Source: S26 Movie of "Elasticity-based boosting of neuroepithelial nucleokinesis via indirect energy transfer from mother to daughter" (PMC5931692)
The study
The authors examine how neural progenitor cells in the mouse embryonic cerebral wall move their nuclei between the apical and basal surfaces, and test the mechanical properties of the tissue close to the apical surface, using live imaging, laser ablation and simulation.

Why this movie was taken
It is a check on how a cell responds to laser ablation of its soma. One M-phase progenitor in a cultured cerebral wall (mid-embryonic, about E13) was sparsely labelled by in utero electroporation with LynN-mCherry, a plasma membrane marker. A pulsed 365-nm laser was aimed at the centre of the soma (magenta circle). En face confocal planes (over 15 µm, 2-µm steps) were reconstructed in 3D and are shown as a single side view, apical side down; the dashed blue line marks the apical surface. Signal appears dark on white. Printed clock 0 to 40 s, 9 frames, 5 s apart by the caption (the methods say 10 s). Whether the 0 s frame precedes the laser pulse is not stated. No scale bar is visible.

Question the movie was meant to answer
What happens to the shape and outline of an M-phase cell after a laser is applied to the centre of its soma?

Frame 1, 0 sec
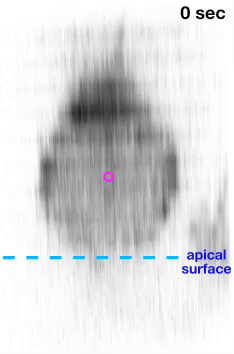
The cell is a neural progenitor of the embryonic cerebral wall, rounded up for mitosis at the apical surface, where these cells normally divide. Progenitors in this pseudostratified epithelium span the wall with a thin basal process and a small junction-bound apical endfoot; their nuclei move apically to divide, and the daughters' nuclei then move basally. In other animal cells, mitotic rounding comes from a contractile actomyosin cortex balanced against internal osmotic pressure, and a rounded cell can push on its crowded neighbours. The laser test asks what happens to that balance when the soma is hit at its centre: the cell might shrink, burst, deform under its neighbours' pressure, or hold its shape.

Here the soma is broad and full, its apical end close to the ventricular face, and LynN-mCherry marks a continuous-looking membrane along both flanks. Basally it narrows to a strongly labelled cap and a thin strand, probably the basal process that these cells keep through mitosis. The grey interior is likely membrane in front and behind, overlaid by the projection, with blur along the apicobasal axis. No collapse or breach is evident, so the cell appears intact, whether or not the pulse has already been delivered.

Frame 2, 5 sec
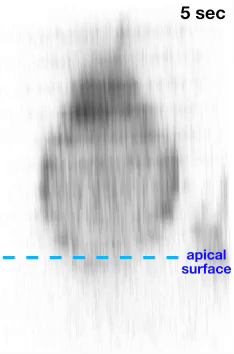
The progenitor keeps its lateral mitotic shape, but its apical end is already filling out. Both flanks, the greatest width and the basal strand hold, while the soma next to the ventricular face broadens by roughly 5–10% of the cell's width, and the faint LynN-mCherry just beyond the apical surface spreads wider. Pressure is probably being relieved first on the side that faces fluid rather than neighbours, although a small swelling of the whole apical end would look similar.

The laser pulse probably fell in this interval. The target mark has gone, and LynN-mCherry drops by about a fifth in the cap and soma together but only about a tenth in neighbouring membrane. In the study's other LynN-mCherry ablation, steady label falls by similar amounts in the first image after the pulse. The paler cap and interior therefore mostly report bleaching by the laser, not membrane rearrangement. The cell has neither burst nor crumpled in these first seconds, as expected if damage at the centre spares most of the cortex or if any small tear is being repaired; in other cells, membrane repair is activated within seconds (PMC8476590).

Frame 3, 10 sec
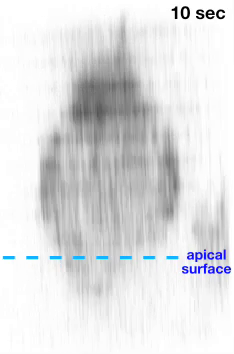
The progenitor is starting to bulge apically into the ventricular space. At 5 s only a faint trace of LynN-mCherry lay beyond the apical surface; now a tapering, membrane-bounded lobe extends past it. The advance is only about one optical step, but the basal cap, the basal strand and the neighbouring labelled membrane stay put, so drift of the tissue is an unlikely cause.

Both flanks keep their positions and the soma its width, so the cell has neither collapsed nor visibly narrowed. The ventricular face is probably its least supported side. Laser damage may have weakened the apical cortex or loosened it from the membrane, so that internal pressure pushes the membrane out like a bleb. Alternatively, water entering through a leaky membrane could swell the cell, or neighbours could be squeezing it; the unchanged width gives no direct sign of squeezing so far. The membrane still outlines the lobe, arguing against gross rupture.

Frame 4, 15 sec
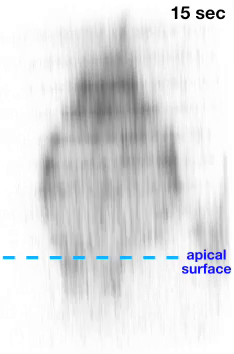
The apical bulge is widening into a blunt, bleb-like lobe rather than pushing much further out. LynN-mCherry now lines two separate side walls beyond the apical surface with a paler space between them, where at 10 s there was a faint taper. This fits cytoplasm flowing into a membrane-bounded pocket, though the projection does not resolve whether its tip is closed.

The soma keeps nearly its full width at its middle, and the basal strand remains attached. The strong flank labelling, however, now stops further from the ventricular face, and the apical shoulders look slightly slimmer. Membrane and volume may be shifting from the apical half of the soma into the lobe, driven by internal pressure, by neighbours pressing inward, or both. The shoulder change is too small to separate these. Swelling alone would not readily explain slimming shoulders, if that trend holds. The basal cap is paler again, which could be membrane redistribution or bleaching.

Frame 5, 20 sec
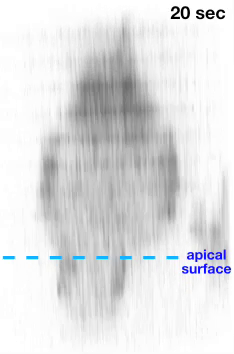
The apical lobe lengthens again, pushing further into the ventricular space while it also widens. LynN-mCherry beyond the earlier tip rises clearly, and the lobe's end advances by nearly one optical step, about as far as it did when it first appeared. Its side walls are more distinct and stand slightly further apart, so the outpocketing is now about half as wide as the soma. The walls look nearly parallel near the soma, as expected if pressurised cytoplasm is filling a membrane pocket. Blebs in other cells expand under intracellular pressure and can stall once a new cortex assembles (PMC3989058); this lobe shows no sign of stalling yet. The advance may be smoother than it looks, because planes spaced along this axis turn growth into steps.

The soma keeps its full width and its basal strand. Strong flank labelling again reaches further apically, so the shoulder slimming suggested at 15 s has not held and was probably fluctuation. Neighbours are not visibly squeezing the soma so far, although they may be pressing steadily. The tip remains too faint to show whether it is sealed.

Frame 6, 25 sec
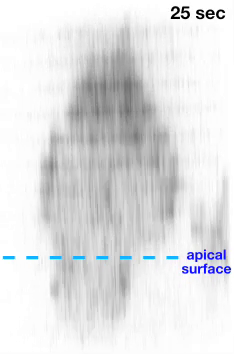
The apical lobe keeps inflating, now mainly sideways. Both LynN-mCherry side walls have moved outward since 20 s, taking the lobe from about half to nearly three-fifths of the soma's width, with a small further apical advance. Widening on both sides fits continued filling of a membrane pocket by pressurised cytoplasm better than a sideways shift of the cell. If the apical junctional ring limits the neck, it has not stopped the lobe broadening beyond it.

The soma has not emptied in step: its widest part and basal strand hold. The basal shoulder on one side looks slightly slimmer and its flank labelling weaker, giving a more tapered outline, but a similar apical change at 15 s reversed. A modest loss of soma volume, helped by neighbours' pressure, could feed the lobe; water uptake through leaky membrane could also contribute. The outline remains continuous enough to argue against gross rupture, although the faint tip is still unresolved.

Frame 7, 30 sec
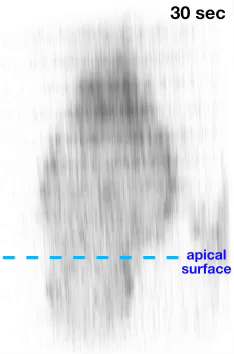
The apical lobe is still inflating, mostly sideways. Its LynN-mCherry side walls have moved out since 25 s, taking it to just over three-fifths of the soma's width, while its faint end reaches slightly further. One wall now runs obliquely, flaring outward from the apical surface, which could mean membrane ballooning through an opening, perhaps the endfoot's unlabelled junctional ring. The cell is also wider at the ventricular face itself than at 25 s, however, so any such ring is either being stretched or does not tightly hold the lobe.

The soma keeps its greatest width, but its basal shoulder on the lobe's side has drawn inward further, by about 3% of the cell's width beyond its place at 25 s, with weaker membrane label there. The opposite flank moves by about 1% or less. This is the first sign, small but continuing, that the soma is giving up volume while the lobe fills; neighbours pressing inward, internal pressure or both could drive it. Water uptake may still contribute. The side walls persist, arguing against gross rupture, but the tip remains unresolved.

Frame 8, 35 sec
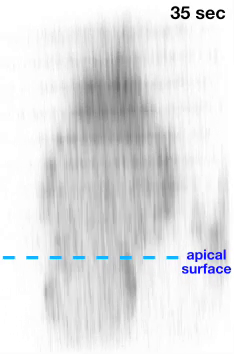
The apical lobe is still ballooning, now to about seven-tenths of the soma's width. The LynN-mCherry side walls have each moved slightly outward since 30 s, and both now bow out from a shallow waist near the apical surface before curving back in; at 30 s only one wall flared. The lobe has hardly lengthened but has become blunter as its far end fills sideways. The matching flare suggests some restriction at the ventricular face, perhaps the endfoot's junctional ring. The waist is only slightly narrower than the lobe, though, and has widened as the lobe grew, so a tight, fixed neck is unlikely.

The inward shift of the basal shoulder on the lobe's side persists and reaches slightly further down the flank, so it is not flicker. The soma's greatest width is nearly held, about 2% less than before, while the basal cap sits a little toward the opposite side. Gradual volume loss into the lobe fits this, perhaps under neighbours' pressure, although part of the shoulder change may be the cell tilting along with its cap. The inward-curving walls suggest a rounded pocket rather than an open tear, although the tip is still unresolved.

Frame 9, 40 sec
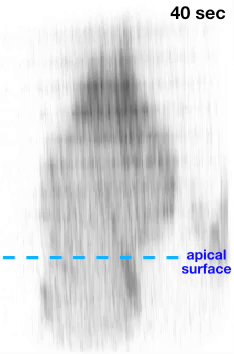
The apical lobe is still inflating as the movie ends. Both LynN-mCherry side walls have moved out again, bringing the lobe to about three-quarters of the soma's width, with little added length. A shallow waist near the apical surface persists, clearest on one side, so the pocket may still be filling beyond a partial restriction.

The soma now narrows slightly. Its basal shoulder on the lobe's side remains drawn in, leaving that level 6–8% narrower than at 5 s, and the greatest width is about 5% down. The basal cap, soma and lobe all become more strongly labelled together, so the stronger cap does not show membrane returning to it; imaging variation could contribute.

Over 40 s, then, the progenitor bulged into the ventricular space without collapsing or visibly rupturing. If soma and lobe are roughly round in cross-section, the narrowing could supply only about a third of the lobe's volume; the rest implies water uptake or thinning in the depth this view hides. In other work, mitotic MDCK cells that cannot make room are pushed out of confinement by their own rounding force (PMC4696517). Stored pressure of that kind and neighbours' push could both drive the outflow here, but with unlabelled neighbours and no unablated control in this movie, they cannot be separated.

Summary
Neural progenitors of the cerebral wall round up at the ventricular surface to divide. In animal cells generally, mitotic rounding balances internal pressure against a contractile actomyosin cortex; here neighbours also crowd the soma.

At 0 s the LynN-mCherry-labelled progenitor was broad and full, with a basal strand, probably its basal process. A sudden loss of label between 0 and 5 s, like the one at the marked pulse in the study's other LynN-mCherry ablation, suggests that the laser fired in that interval. By 5 s the apical end had filled out, and by 10 s a tapering lobe had extended past the apical surface. Side walls separated at 15 s. The lobe lengthened again by 20 s, when it was about half the soma's width, and then grew mainly sideways, to just over three-fifths at 30 s and about three-quarters at 40 s. A shallow waist appeared from 30–35 s, but the cell also widened at the ventricular face, so a restriction such as the junctional ring is possible and not tight.

The basal strand stayed attached. From about 25–30 s the basal shoulder on the lobe's side drew in and stayed in, and by 40 s the soma's greatest width was about 5% smaller. Internal pressure, neighbours' push, water uptake or a weakened apical cortex could each have contributed to the outflow.

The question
After the laser was aimed at its centre, the M-phase cell neither collapsed nor visibly burst. Its lateral and basal outline stayed largely in place, narrowing only slightly and late, while its apical side ballooned into the ventricular space as a growing, apparently membrane-bounded lobe.

The movie answers this partly. The shape change is clear when 0 and 5 s are compared with 10, 20, 30 and 40 s. Continuity of the outline is less certain, because the lobe's tip is faint and blurred, so a small leak cannot be excluded. The close timing makes the laser the likely cause, but this is one cell with no unablated control. The driving force is not resolved.

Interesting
1. The lobe emerges off-centre, although the target was central. Its position matches a faint patch of label already beyond the apical surface at 0 s. The endfoot may be a pre-existing weak exit. The offset is clear; this explanation is a guess. Label ZO-1 and membrane together, and compare lobe and endfoot positions across cells.

2. The lobe gains labelled membrane while the soma's flank labelling weakens, and the loss is larger on the lobe's side, where the basal shoulder also draws in. Membrane may flow from that flank into the lobe. Confidence is low, given bleaching, projection blur and a slight tilt of the cell. Photobleach or photoconvert a flank patch and follow it.

3. The soma shrinks far less here than in another of the study's ablations, where, in a section 5 µm from the apical surface, an FM4-64-stained M-phase cell lost well over half its cross-section within about 15 s as surrounding membranes moved in. Here the slight narrowing could supply only about a third of the lobe's volume if both are round in cross-section, so the cell may also gain water or thin in the hidden dimension. The small width change is fairly certain; the volume is not. Measure volume with a cytoplasmic label, vary osmolarity, and repeat in isolated cells or with myosin inhibited to separate swelling, neighbours' compression and the cell's own contractility.

